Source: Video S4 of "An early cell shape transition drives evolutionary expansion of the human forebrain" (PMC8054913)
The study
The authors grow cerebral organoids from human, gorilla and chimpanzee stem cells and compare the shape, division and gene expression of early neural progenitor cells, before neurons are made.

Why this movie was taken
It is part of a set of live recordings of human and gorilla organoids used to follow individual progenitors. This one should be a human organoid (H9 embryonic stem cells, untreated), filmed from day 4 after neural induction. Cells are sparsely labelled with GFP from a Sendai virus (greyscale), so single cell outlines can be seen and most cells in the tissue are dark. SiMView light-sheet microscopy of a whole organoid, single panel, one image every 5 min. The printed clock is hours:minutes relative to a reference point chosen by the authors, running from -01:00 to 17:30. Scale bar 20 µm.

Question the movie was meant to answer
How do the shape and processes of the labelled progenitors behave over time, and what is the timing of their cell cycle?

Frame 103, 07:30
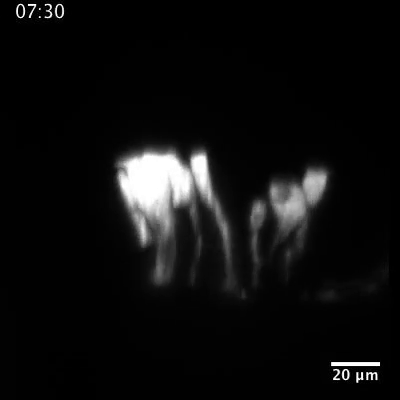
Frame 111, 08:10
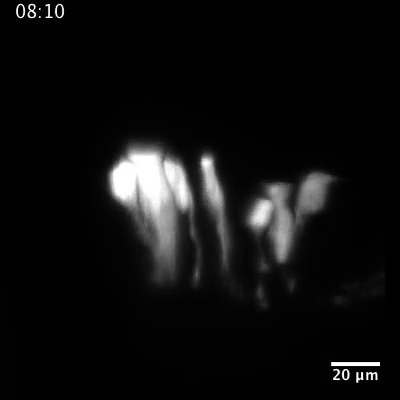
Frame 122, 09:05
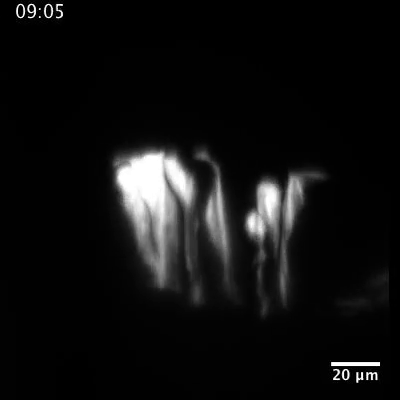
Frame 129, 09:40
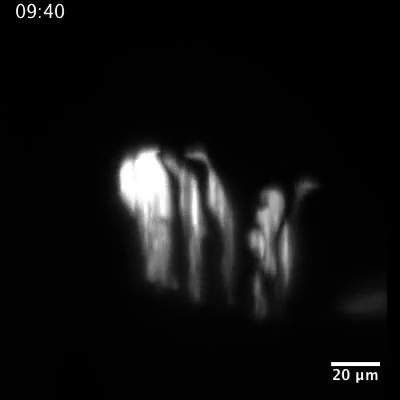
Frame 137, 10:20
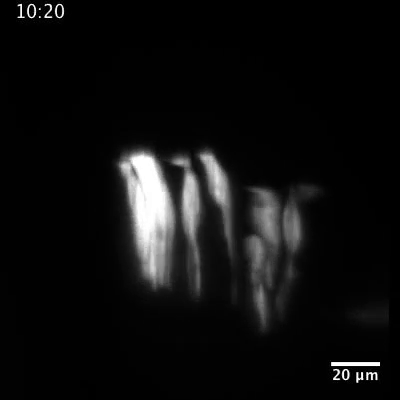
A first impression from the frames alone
A progenitor with an apical process but no visible basal process for hours. Frames: from about 07:10-07:30 a bright bulb sits at a mid-wall to sub-basal level on a thin, beaded apical process. No thread is visible between its blunt outer end and the basal surface at 07:55, 08:10, 08:30, 09:05 or 09:40. It then slips apically and is a bright oval near the apical side by 10:35-11:05, without clear daughters. Other labelled interphase cells here mostly show a foot or a neck. Knowledge: neuroepithelial progenitors normally span the wall in interphase, and short, apically attached precursors without a long basal process are described later in cortical development. Inference: this could be a daughter that failed to regrow its basal process, a transient short-cell state, or a cell with a basal fibre too thin for cytoplasmic GFP. The notes describe the bulb but do not discuss the missing basal process.

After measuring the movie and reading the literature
Missing basal fibre is probably out of view
In a human brain organoid one labelled stem cell shows no outer fibre for about three hours, but the view past it is clear for only a quarter of an hour and the movie does not show whole cells, so the fibre is more likely hidden than absent.

The deciding test, following this cell through the depth of the original stack with a basal marker, cannot be run here. What follows concerns one cell.

Early neuroepithelial cells normally reach from the lumen to the outer surface of the wall. The first reader noticed one labelled cell in a human organoid that seems to hang on its lumen-side thread with nothing on the other side. The picture is partly there. From 07:30 a bright bulb sits on a thin, uneven apical thread, its outer end is blunt, and at frames 107-108 the space beyond it is as dark as background. No continuous outer fibre was found later either.

Three details weaken the claim. The bulb starts close to the outer surface, only about 7-12 um away, so the missing piece is short. The space beyond it is clear in only 3 of 34 frames; afterwards a bright broad neighbour lies against it. And the movie does not show whole cells: in 4 of 4 frames from 98 to 101 a thread stands without a soma on it.

One of my own controls failed. I had thought the broad neighbour's apical process vanished and came back; tracing showed that the returning thread belongs to another cell. A weaker control holds: in 12 of 12 sampled frames three cell bodies share at most two visible apical threads, so at least one process that should exist is unresolved. That shows processes can be missed, not that this basal one was.

There are hints of something on the outer side. A fleck lies in the wake of the soma clearly in 2 of 16 frames, and the outer end of the apical soma looks pointed in at least 6 of 11 later frames. Both could belong to a neighbour, and a second body overlaps in places.

Similar blunt cells appear in 2 of 4 other movies, one each, without a test of basal contact. The source paper reports loss of the basal process only at division and its matching figure is cropped away from this cell. Subramanian and colleagues found the process retracted in every dividing neuroepithelial cell and never in non-dividing ones, and cells could take hours to regain a spindle shape.

Verdict: a hidden, out-of-plane or dim process is the likeliest reason (about 62%), with slow regrowth after division next (about 16%). Which imaging limit applies is untested. A true three-hour absence is left at about 8%.

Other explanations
(1) Daughter slow to regrow its basal process (about 16%). For: divisions in this flank at about 02:40-03:10; a regrowing process could explain the late point. Against: organoid daughters regrew within 60 min (mean 29.5 min, n=17); the bulb is first in view over 4 h later, and lineage is untraceable. That paper says the full spindle shape can take up to 12 h in organoids, so a blunt outline alone is not abnormal.
(2) Early withdrawal before mitosis (about 12%). For: soma moves apically at 10:25-11:05 and a second body appears later. Against: no rounding or division seen; published retraction precedes cytokinesis usually by an hour or less.
(3) Distinct short precursor without basal contact (about 6%). For: blunt for about 3 h. Against: later pointed end (ownership uncertain), pre-neurogenic stage, no marker.
(4) Dying or detaching cell, or another cause (about 4%). Against: apical thread kept and no fragmentation before it leaves view at about frame 178.

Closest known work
Nearest opened: PMC5290330, Subramanian 2017. Same: GFP time-lapse of human neuroepithelial cells in tissue and 5-week organoids with temporary absence of the basal process. It found retraction at mitosis in 40/40 and 17/17 cells, regrowth afterwards, and never in non-mitotic cells, with depth projections checked. Differs: here one non-rounded cell, about 3 h, no depth data. What is left as new: only an unproven possible exception in 1 cell.
PMC4309187 (passages opened), review: TAG-1 knockdown removes basal processes and somata crowd apically in mouse. Differs: experimental, and here the soma sits basally at first.
PMC10662950 (search opening only): truncated radial glia in late ferret cortex; far later stage.
PMC8054913 (source, opened): mitotic loss only.

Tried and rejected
My first detection control (the broad cell's apical process vanishing at frames 110-112 and returning at 120-122): rejected, the thread belongs to the right flank cell. The basal strip at 137-141 as the bulb's own foot: it joins the top of the broad cell in 137-139, so it probably belongs there. Width profiling of the late point: failed, neighbours filled the window. Automatic fleck search: not isolated in 9 of 16 frames. Tracing the bulb to the earlier divisions: failed, soma out of view. Frame-correlation splice check: no obvious splice in frames 95-150; a mild drop at 108-109 (0.956) fits a small focus or plane change.

